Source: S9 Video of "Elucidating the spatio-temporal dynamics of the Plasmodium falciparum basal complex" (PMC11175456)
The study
The authors use live imaging and expansion microscopy to study the basal complex, the cytokinetic ring of the malaria parasite Plasmodium falciparum, during division inside red blood cells, when one schizont produces many daughter cells (merozoites). They test which factors matter for how the ring behaves.

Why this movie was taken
It belongs to a test of intracellular calcium, comparing parasites given the membrane-permeable calcium chelator BAPTA-AM with DMSO (vehicle) controls. The movie's caption says 30 µM BAPTA-AM, added immediately before imaging and kept in the medium; the figure legend instead lists Video 9 as the DMSO control, so the treatment is not fully certain. Green is PfCINCH-mNeonGreen, marking the basal complex; magenta is PfIMC1c-mCherry, marking the inner membrane complex, a membrane structure underlying the parasite's plasma membrane; overlap looks white. Single merged panel, 3D rendering of Airyscan confocal z-stacks taken about every 20 min. The caption gives 13 h of imaging; the printed clock runs from 00:00 to about 8 h 28 min. Scale bar 1 µm; its on-screen length differs between first and last frames, so the magnification changes.

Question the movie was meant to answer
How do the basal complex rings and the inner membrane complex change over time under this treatment, and does the parasite egress?

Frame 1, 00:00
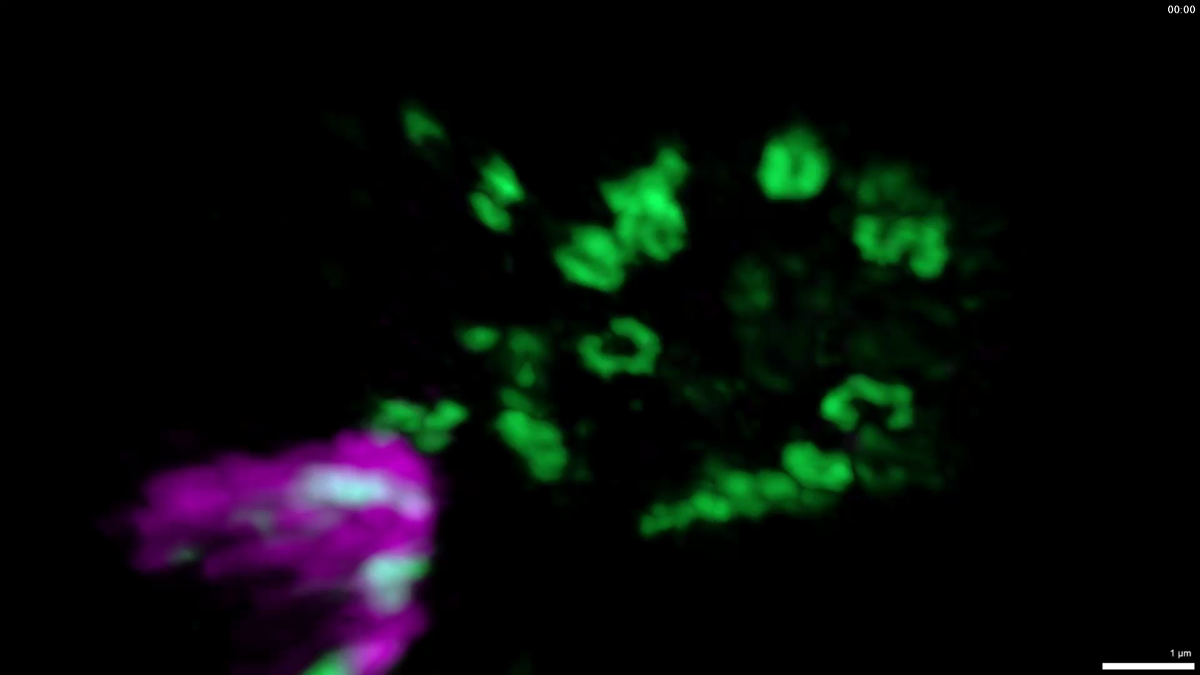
This is a *P. falciparum* schizont inside a red blood cell, starting to divide its shared cytoplasm into many merozoites at once. Each daughter builds its own basal complex, marked here by PfCINCH. From other work, the ring starts near the daughter's apical end, widens as it moves basally at the leading edge of the growing inner membrane complex (IMC), then narrows and helps separate the merozoite from the residual body. PfIMC1c, an alveolin, reports the IMC-associated scaffold behind the ring. Egress from the red cell follows and is known to depend on calcium signalling. Chelating intracellular calcium with BAPTA-AM asks whether ring expansion and contraction need calcium too, although the legend's DMSO label leaves this cell's treatment uncertain.

The central schizont appears to be in early segmentation: roughly a dozen separate PfCINCH structures are spread around it, and those seen face-on are open rings about 0.7–0.9 µm across, while others are probably rings seen edge-on as bars. Gaps in some could be real or due to limited axial resolution. These rings have almost no detectable PfIMC1c beside them, so the scaffold has probably barely accumulated. The neighbouring parasite, rich in PfIMC1c, is probably further along, which suggests the weak signal here is not simply failed detection.

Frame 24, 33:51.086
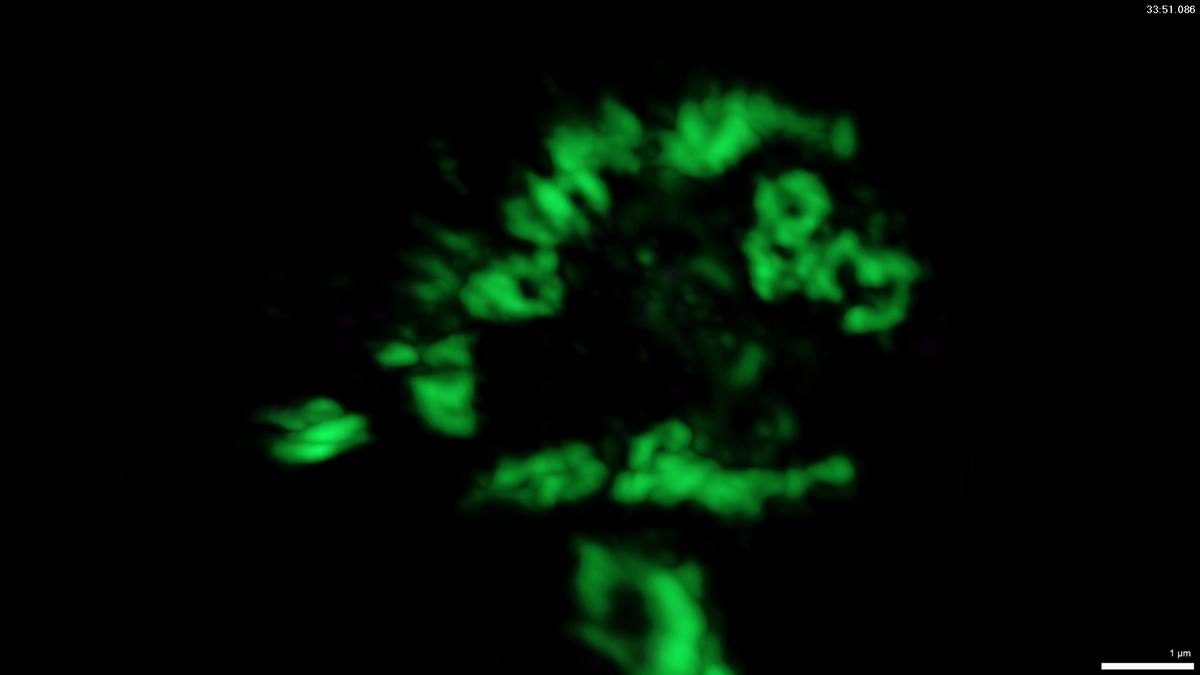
The central schizont is still in the early, open-ring part of segmentation, with its PfCINCH rings separate and no reliable widening yet. The best face-on ring is about 0.85 µm across at the start, and its longer outline at 17 min contains two unequal openings, so two overlapping rings or a bent one explain it better than growth of a single ring; by 34 min it cannot be followed with confidence because the parasite has turned. Its rings remain open around the schizont's periphery, with no consistent narrowing, so contraction has not begun. If BAPTA is present, it has not made the rings collapse in 34 min. In other work, IMC growth accompanies ring movement toward the basal end, yet PfIMC1c beside these rings remains near undetectable.

The PfIMC1c-rich neighbour is gone by 17 min, and a PfCINCH-positive body without PfIMC1c lies below instead. The neighbour may have drifted out or egressed, and the new body may be another parasite; neither event is shown. With that internal reference lost, the missing PfIMC1c signal is now harder to interpret.

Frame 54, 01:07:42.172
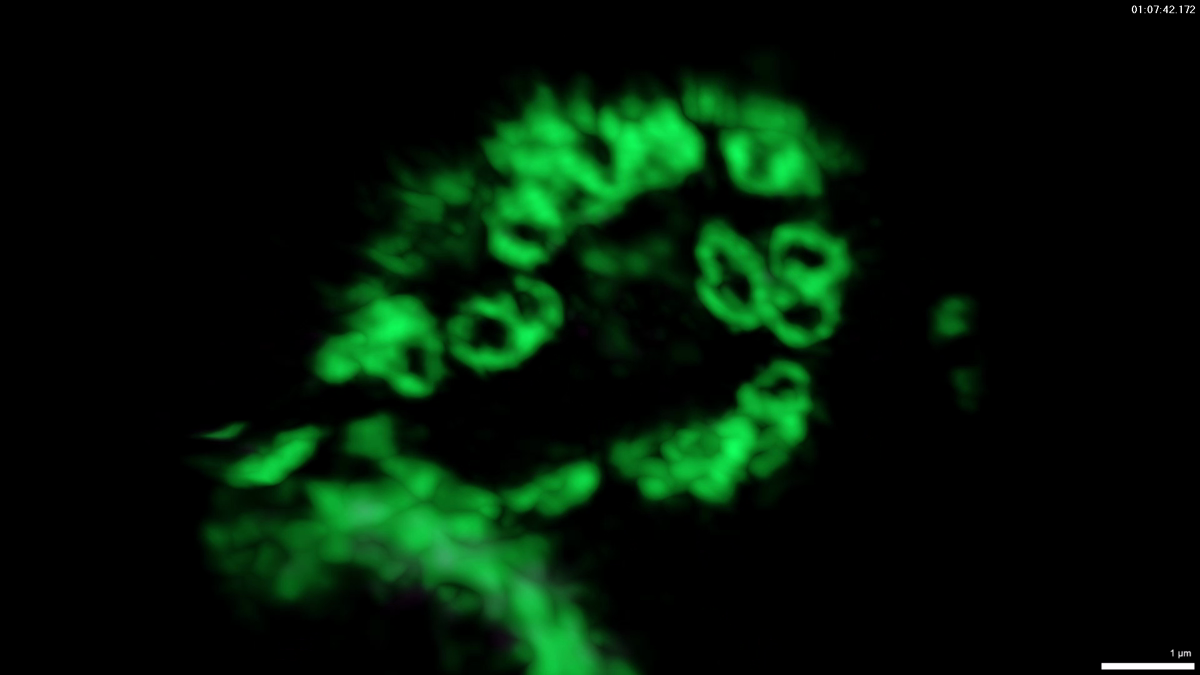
The central schizont is still in the expanding, pre-contraction part of segmentation. By 51 min, and again at 68 min, more of its basal complexes appear as complete PfCINCH rings with clear central openings, where several at 34 min looked thick-walled or broken. The face-on rings measure roughly 0.85–0.9 µm, and one oval ring is about 1.2 µm long, so none has clearly narrowed. The parasite probably turned between time points, so individual rings cannot be matched; the clearer openings could reflect better orientation as well as real widening. Neighbouring rings now touch around the dark interior, as expected if daughters pack closely around a still-shared cytoplasm, which itself is unlabelled.

PfIMC1c remains undetectable at these rings, but faint overlap now appears in the adjoining PfCINCH-positive body. That partly restores the internal reference, suggesting low PfIMC1c in the central schizont, though this signal is weak. If BAPTA is present, the rings have stayed intact for over an hour; contraction is still untested.

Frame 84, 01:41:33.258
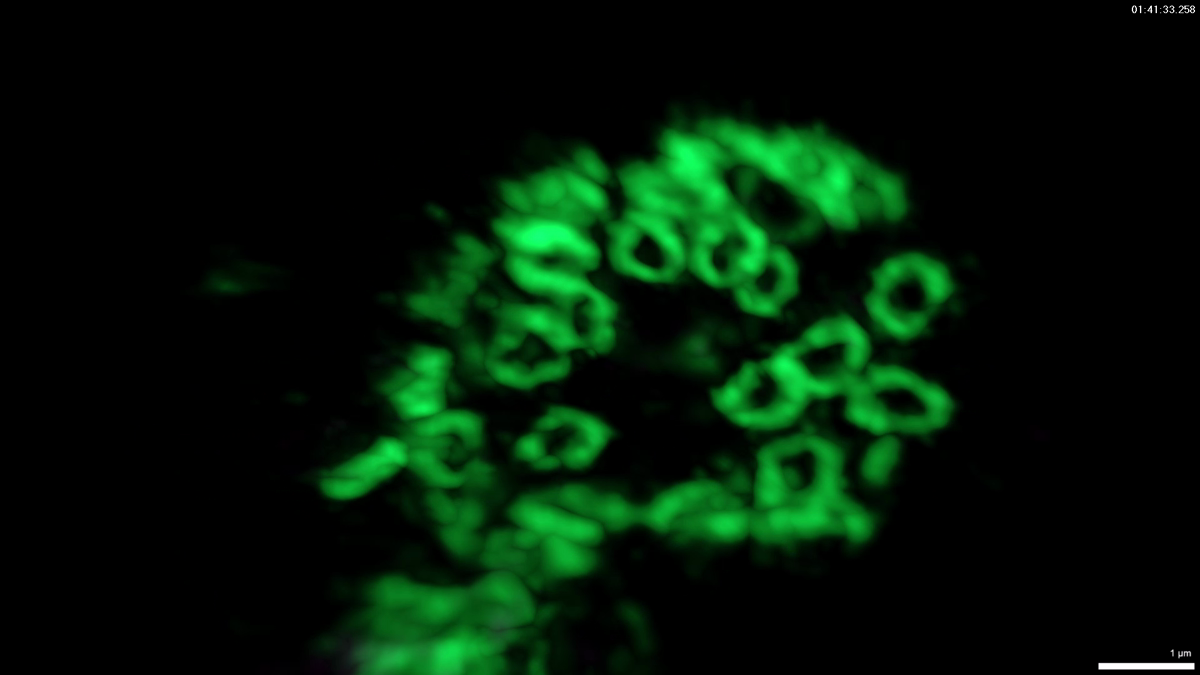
The central schizont is still holding its basal complexes open, with no sign of contraction after about 100 minutes. At 85 min its PfCINCH rings form an almost continuous chain around the unlabelled interior. By 102 min several stand apart, and most face-on rings span about 0.75–0.95 µm, with one oval near 1.1 µm and one small ring near 0.65 µm. That is essentially the earlier range, so the rings have not measurably widened so far; the looser spacing could be turning of the parasite or daughters shifting.

About a dozen rings are now face-on, with further tilted or edge-on bands, so my opening count of roughly a dozen was probably low. This number fits many daughters dividing at a similar stage, and if BAPTA is acting, it has not made the rings collapse.

PfIMC1c overlap stays weak and confined to the adjoining body, leaving IMC growth in this schizont unresolved. Egress has not occurred.

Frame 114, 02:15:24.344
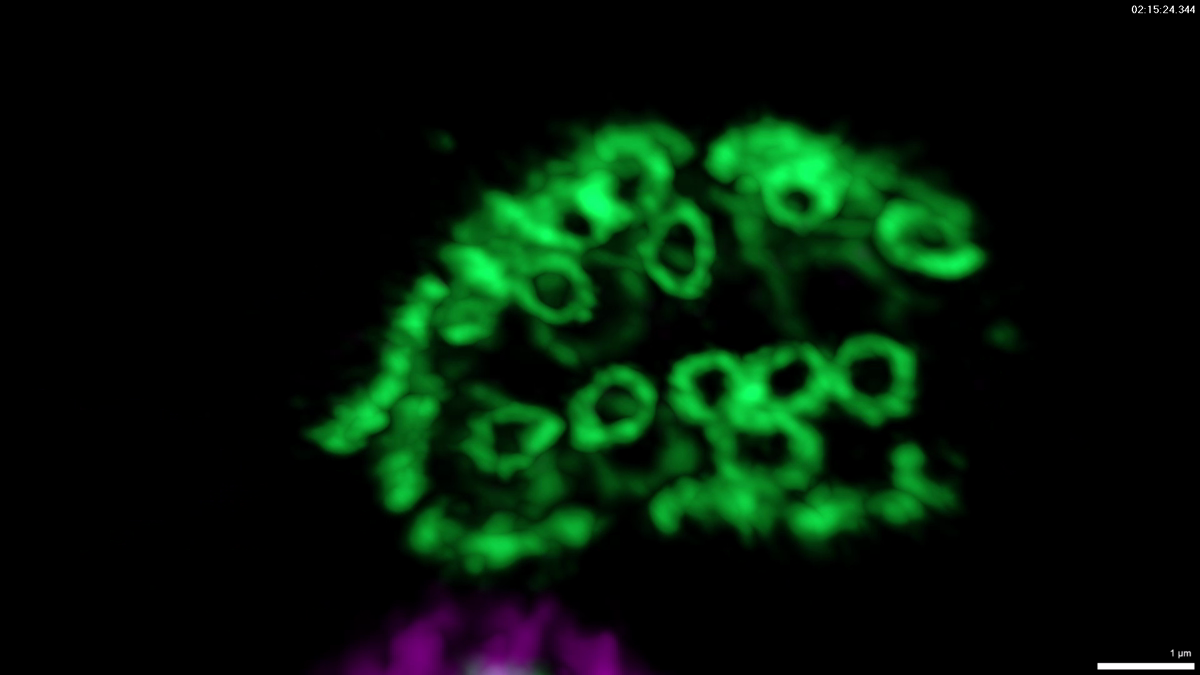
The central schizont is still in its open-ring, pre-contraction phase, and its basal complexes have probably begun to widen. The long axis of the face-on PfCINCH rings, which tilt does not shorten, rises from about 0.55 µm through the middle of the wall at 102 min to about 0.62 µm at 118 and 135 min. Individual rings cannot be matched, so better face-on views could explain part of this small step. By 118 min many rings have clear openings and better-defined walls, and by 135 min they line a wide, dark interior that is probably still-shared cytoplasm. The parasite seems to have turned again, so this new arrangement need not mean that daughters have moved. Faint PfCINCH arcs now cross the interior; they are probably basal complexes at another depth, though a small unassembled pool is possible.

A strongly PfIMC1c-positive body appears beside the schizont at 118 min, and one lies below it at 135 min, perhaps the same drifting parasite. This restores the strong reference lost earlier, so PfIMC1c really is comparatively low in the central schizont, supporting an earlier stage or weaker expression. If BAPTA is acting, ring integrity has survived over two hours of it; contraction and egress remain untested.

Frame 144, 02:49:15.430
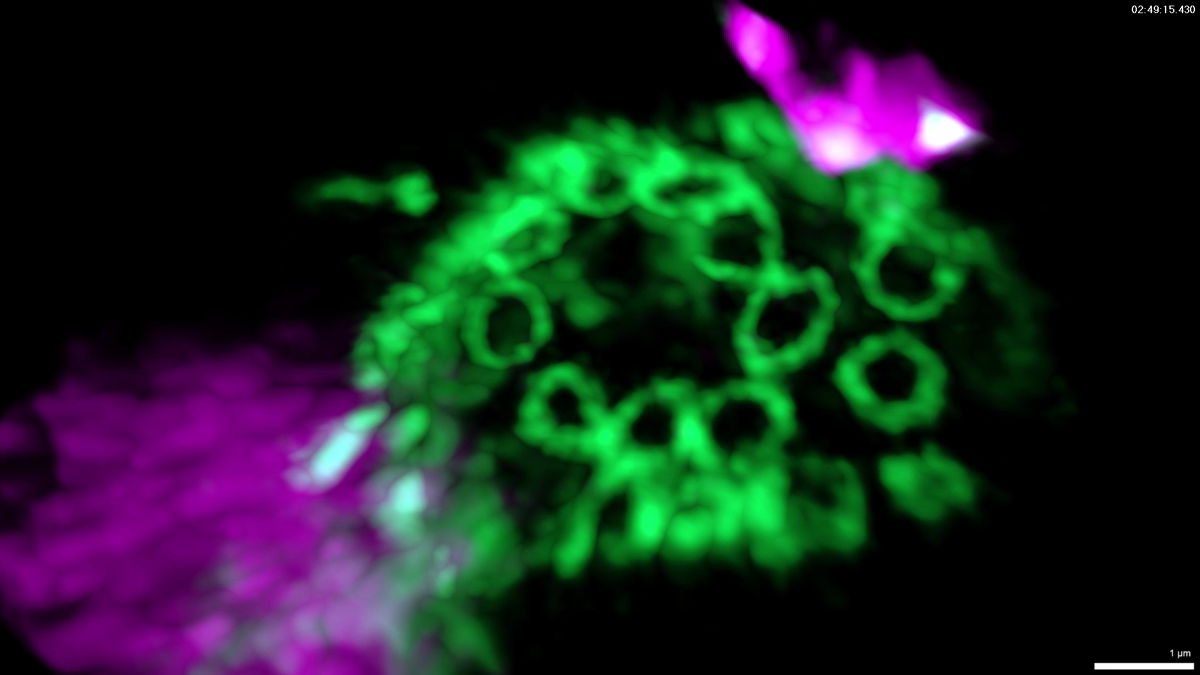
The central schizont is still in the open-ring phase at 169 minutes, and its basal complexes are widening. The long axis of the face-on PfCINCH rings, through the middle of the wall, averages about 0.66 µm at 152 min and 0.73 µm at 169 min, against about 0.62 µm at 135 min; their outer edges now reach about 1.0–1.1 µm. Tilt shortens only the other axis, so turning alone explains the trend poorly, although individual rings still cannot be matched. Rings still surround the dark interior, with no sign of contraction or egress.

PfIMC1c-rich bodies arrive on two sides by 169 min, probably other parasites drifting in. Their PfCINCH overlap is in compact patches rather than open rings, perhaps later-stage or edge-on basal complexes. Beside them, the central schizont's rings still have almost no PfIMC1c, strengthening the case that its level is truly low. If BAPTA is acting, it has blocked neither ring maintenance nor, so far, expansion.

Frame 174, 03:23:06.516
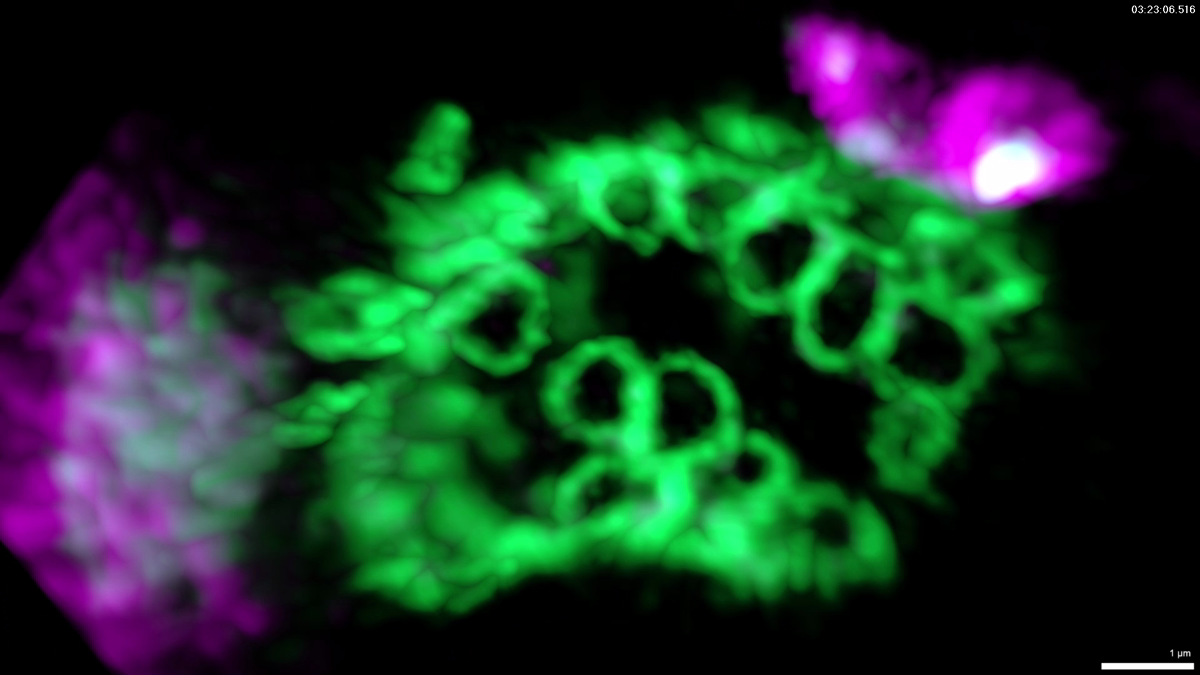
The central schizont is still expanding its basal complexes, and they now approach full width. The long axis of the face-on PfCINCH rings, through the middle of the wall, reaches about 0.8 µm at 186 min and 0.9 µm at 203 min on the opening magnification, roughly 60% wider than at 102 min. That is close to the 0.96 µm mean reported for fully expanded *P. falciparum* basal complexes [PMC10317984]. A tilted ring looks narrower than it is, so viewing angle cannot easily produce these larger widths. A small ring of about 0.75 µm is more likely tilted, partly sampled or lagging than contracting, because its neighbours remain wide. Rings now press against each other, as expected if widening daughters crowd around the shared cytoplasm.

At 203 min faint PfIMC1c appears on ring walls, about twice the earlier level there. The dark interior between the rings gains none, so haze from the PfIMC1c-rich neighbours is an unlikely source; this is probably the first IMC scaffold reaching detectable levels. If BAPTA is acting, expansion continues after more than three hours. Contraction and egress are not visible.

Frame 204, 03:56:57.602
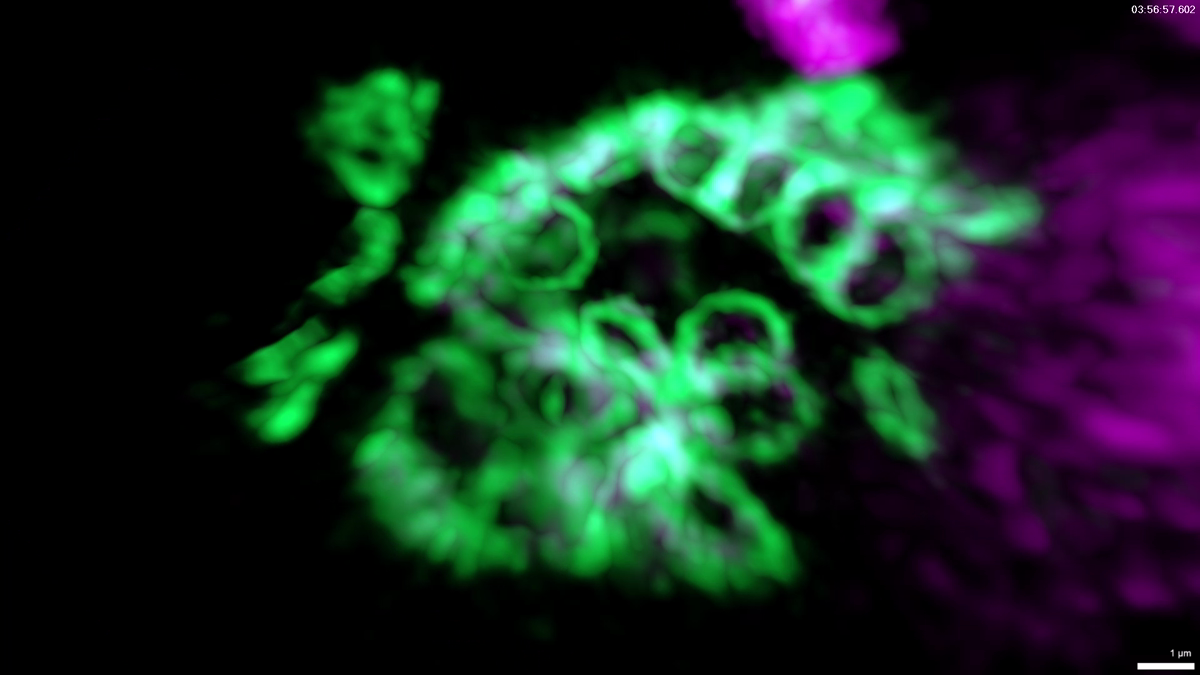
The central schizont is now clearly accumulating PfIMC1c around its basal complexes, while those rings stay wide open. At 220 min PfIMC1c on the ring walls is already well above its 203 min level, strongest near the PfIMC1c-rich neighbour and at one bright lower junction. By 237 min it lies on ring walls across the schizont, including rings far from any neighbour, and faint PfIMC1c appears inside several rings. Haze alone would not give this pattern, so scaffold extending behind each ring, viewed partly end-on, is the better reading. A small PfIMC1c-rich body close by keeps steady brightness, so a changed display contrast is unlikely.

The rings hold their width, with a long axis near 0.85–0.9 µm on the opening magnification, so expansion has levelled off and contraction is not evident. The scale bar now shortens while the rings stay the same size, so it inflates sizes from here on.

A few PfCINCH structures now stand apart at one edge, perhaps from turning or daughters spreading; the rest remain clustered, so egress is not shown. If BAPTA is acting, PfIMC1c recruitment proceeds.

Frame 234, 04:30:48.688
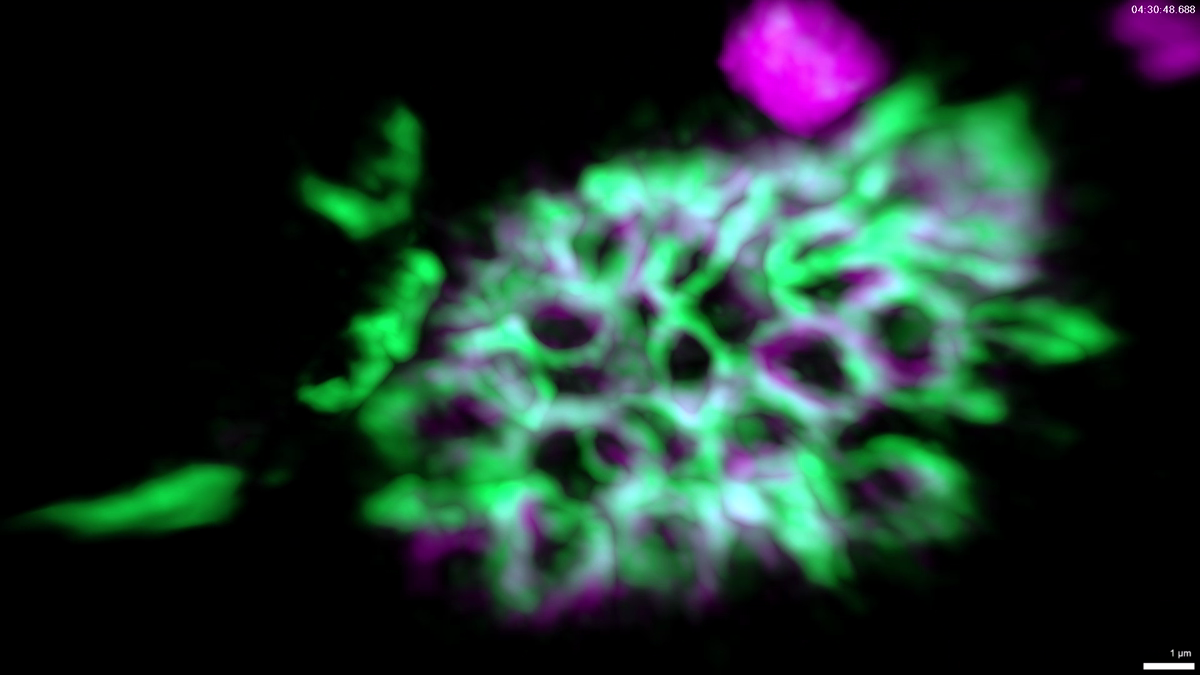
The central schizont's daughters are now probably building IMC scaffold behind their basal complexes. By 254 min PfIMC1c fills patches inside several PfCINCH rings, and by 271 min it lines ring walls across the schizont. It also extends beyond PfCINCH at the lower edge. The signal strengthens while the large PfIMC1c-rich neighbour moves away, so haze is now an unlikely source, and the small PfIMC1c-rich body nearby stays equally bright, so display contrast does not explain the rise.

The dark interior is still open at 254 min but packed with rings by 271 min. Basal complexes moving inward as daughters elongate would explain this, with scaffold trailing outward, but turning of the parasite could too. The best face-on rings keep about the same width as at 237 min, so contraction has not begun; the smaller ones are probably tilted or partly overlapped, and the ring-bearing territory as a whole looks broader.

The outlying PfCINCH structures lack PfIMC1c, which makes daughters spreading from this schizont less likely; they may belong to another parasite. Egress is not evident. If BAPTA is acting, it has not prevented PfIMC1c accumulation.

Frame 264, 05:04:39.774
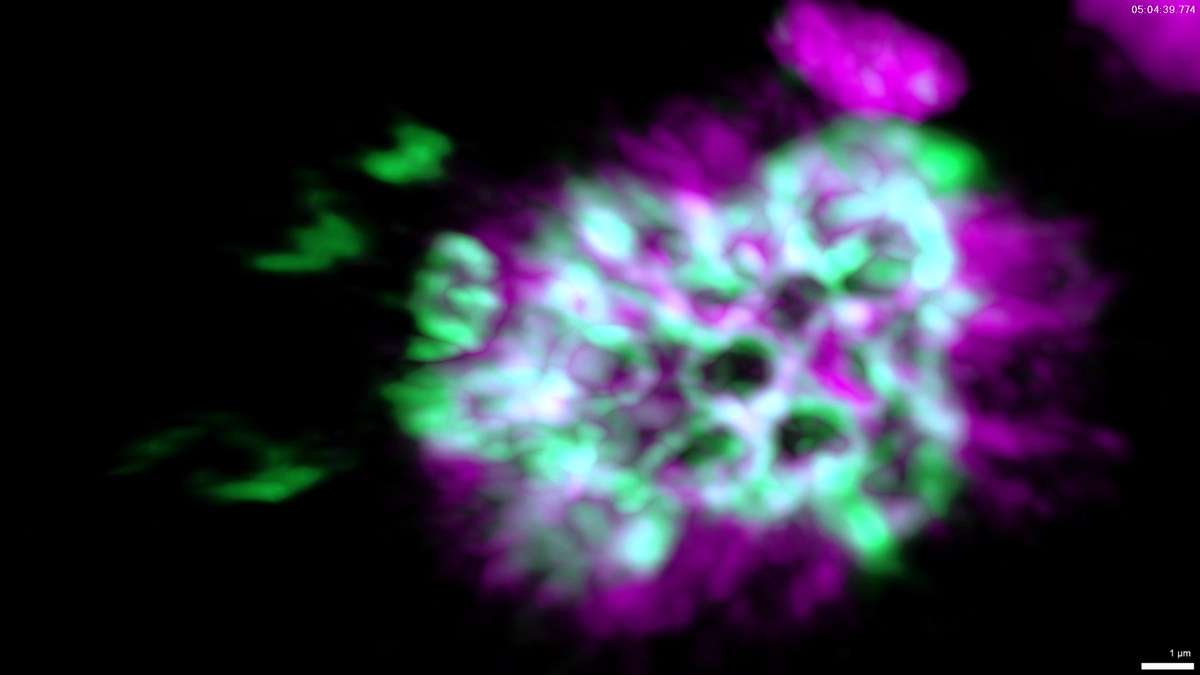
The central schizont's daughters are now elongating: their IMC scaffold extends well beyond the basal complexes. At 288 min PfIMC1c forms a faint fringe outside the PfCINCH rings, and by 305 min it is a broad, streaky halo around most of the schizont, while PfCINCH occupies a more compact central territory. This is the arrangement expected if apical ends face outward and each ring advances inward at the basal edge, leaving scaffold behind it. The halo surrounds several sides at once, so turning alone explains it poorly, and it supports the inward movement I proposed at 271 min. PfIMC1c has also accumulated further, since nearby PfIMC1c-rich material keeps its brightness.

Central rings are as wide at 288 min as at 271 min, but by 305 min the measurable face-on rings are about a fifth narrower and the PfCINCH territory has lost about a sixth of its area. Contraction may therefore be starting, though few rings can be measured and the rest could be tilted. Several still have clear openings. Daughters remain clustered, without egress. If BAPTA is acting, scaffold extension continues at five hours.

